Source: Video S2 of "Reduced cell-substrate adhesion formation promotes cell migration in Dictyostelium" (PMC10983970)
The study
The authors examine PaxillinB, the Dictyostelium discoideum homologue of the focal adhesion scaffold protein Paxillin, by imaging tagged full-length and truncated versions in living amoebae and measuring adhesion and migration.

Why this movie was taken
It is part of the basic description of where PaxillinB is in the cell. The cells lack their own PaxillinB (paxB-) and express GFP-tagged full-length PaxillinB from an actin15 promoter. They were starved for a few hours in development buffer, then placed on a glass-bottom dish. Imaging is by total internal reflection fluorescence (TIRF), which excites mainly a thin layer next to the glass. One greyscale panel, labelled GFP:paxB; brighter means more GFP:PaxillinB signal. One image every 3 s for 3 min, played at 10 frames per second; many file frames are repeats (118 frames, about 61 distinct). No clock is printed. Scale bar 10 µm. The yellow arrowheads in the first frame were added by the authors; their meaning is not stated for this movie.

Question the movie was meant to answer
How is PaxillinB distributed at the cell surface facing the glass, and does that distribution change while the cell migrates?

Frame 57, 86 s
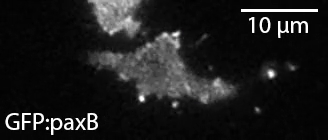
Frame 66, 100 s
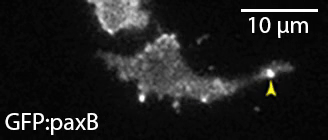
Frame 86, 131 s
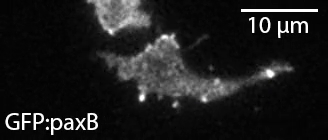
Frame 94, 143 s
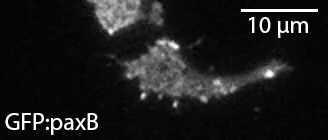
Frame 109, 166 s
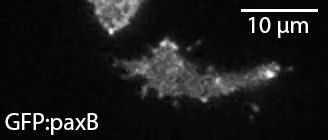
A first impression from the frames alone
A PaxillinB punctum appears ahead of the visible cell and becomes the end point of the later arm. Seen: a compact punctum appears about 5 µm ahead of the pseudopod at about 30 s real time, brightens over several images, and stays almost fixed. A thin bridge joins it at about 69-75 s and the arm then widens up to it. Established: Dictyostelium filopodia can carry adhesion proteins at their tips. Inference: a raised filopodium or membrane flap may choose and load a foothold before the ventral membrane arrives, so the contact would steer spreading instead of forming beneath a spread front. TIRF hides any link above the glass, so 'ahead of the cell' holds only at the substrate.

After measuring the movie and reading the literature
Amoeba arm touches glass first at its tip
In one amoeba, a spot of the adhesion protein PaxillinB lit up on the glass about 5 µm ahead of the visible footprint and stayed almost in place, and about 45 seconds later contact filling in from both sides joined it to the cell; this fits an arm held above the glass touching down tip first, but that arm was not imaged, and nothing here shows that the spot steered the cell.

The decisive tests cannot be run on these files: no image shows the arm above the glass, and one event in one cell cannot show that a contact steers anything. Of five off-cell PaxillinB spots, one became a lasting end of an arm, one was joined and then lost, one was overtaken sideways, and two were not reached. None of four other movies shows the full sequence, and in the TalinB and VinculinB movies detached spots vanished without an arm.

What was seen is clear. The glass at the site is dark until 27 s; at 30 s a compact spot appears and brightens until the display clips at 51 s. It lies 5.2-5.8 µm from the visible footprint and slides only about 0.65 µm afterwards. A bridge joins it at 72-84 s, depending on threshold. The freezes end before the event, so this is not a splice. The reader's 'end point' holds only late, because the arm reached beyond the spot until about 156 s.

The gap does not close only because the cell spreads up to the spot. From 42 to 72 s the cell edge advances 1.7 µm, while contact around the spot extends 1.6 µm towards the cell and not at all on the side below. Earlier growth is not directional and may be optical. This two-sided filling is what TIRF should show if an arm already hangs over the glass and settles from its tip as well as its base. The same cell began with a separate patch that merged with the footprint, and in the actin movie PaxillinB spots sit in actin-rich protrusions. Against this, haze over the site before onset was not above other directions, so no raised sheet was detected and a thin filopodium may have landed first. The raised arm is an inference, about 70% likely.

The paper arrowheads this very spot at 45-63 s in Figure S1A as an adhesion forming at the ventral surface; the passages I retrieved do not discuss its place ahead of the footprint. The nearest opened work describes filopodial contacts that precede and place later adhesions in animal cells, and Dictyostelium pseudopods are known to contact the substrate and then expand. What remains new is a single timed PaxillinB example in an amoeba. Volume imaging with a membrane marker over many cells, scoring reached against unreached spots, would separate steering from touchdown.

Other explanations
1. A filopodium lands first and its adhesion steers the later arm (foothold), about 12% as a causal claim. For: compact abrupt onset, no haze beforehand, D is filopodium-like, A keeps the arm's end. Against: only 1 of 5 off-cell puncta became a lasting arm end; 1 was joined then lost, 1 overtaken sideways, 2 not reached. Detached spots in S4 and S5 vanished without an arm. Untested: chance comparison, loss of filopodia. A filopodial tip as mere first contact, without steering, is compatible with the best explanation and cannot be separated from a flap here.
2. Ordinary spreading of the cell that happens to reach an independent contact, about 10%. For: the cell edge does advance 1.7 µm. Against: directional growth from A's side.
3. Debris or membrane left on the glass, about 4%. Against: dark before 30 s, steep brightening, growth around the spot.
4. Contact by another, unseen cell, about 2%. No candidate in view.
5. Splice, drift, clipping or glow between two bright objects, about 2%. Frames run continuously through the event; clipping affects intensity, not order; growth is one-sided and the bridge rises to 58 grey and becomes a stable arm.

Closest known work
Nearest opened: PMC4167701 (passages). It reviews that filopodia make the first contacts, that filopodial contacts often direct the position of later adhesions, and that fish fibroblast filopodial adhesions marked by paxillin coincide with lamellipodial advance past them. Same: outlying contact first, broad membrane later. Differs: integrin-bearing animal cells.
PMC3212573 (opened, passages): about 75% of wild-type Dictyostelium pseudopods on a solid support make contact and then expand outward. Same touchdown logic; no PaxillinB.
PMC12505270 (opened, passages) and its preprint PMC12340833 (opened): PaxillinB/VinculinB adhesion lifetime and turnover; retrieved passages do not treat distal puncta.
Abstract only: PMC4589889 (sticky fingers), PMC7425996 (adhesion and Scar/WAVE), PMC8352590 (Dictyostelium filopodia initiation).
Left as new: only the timing and two-sided filling of one PaxillinB-marked contact in Dictyostelium, on 1 event.

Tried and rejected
- Directional haze before onset, to find a raised flap: no excess towards A at 21-27 s. The same measure shows an excess at 42-57 s, so it works, but only for structures near the TIRF layer.
- Control for spot wings: growth before about 45 s is not directional and was dropped from the claim; growth after it is.
- Location of the gap's darkest point: it wanders between 2.0 and 3.5 µm from A with no trend, so it does not say which side fills first.
- Brightness as loading after 51 s: clipped, rejected.
- Early tracks of D and E started at wrong positions; replaced in a check.
- Automatic search for detached spots in the other movies picked up text, scale bars and noise; used only to choose frames.
- Chance test of whether puncta predict arms: impossible with five puncta on one cell.

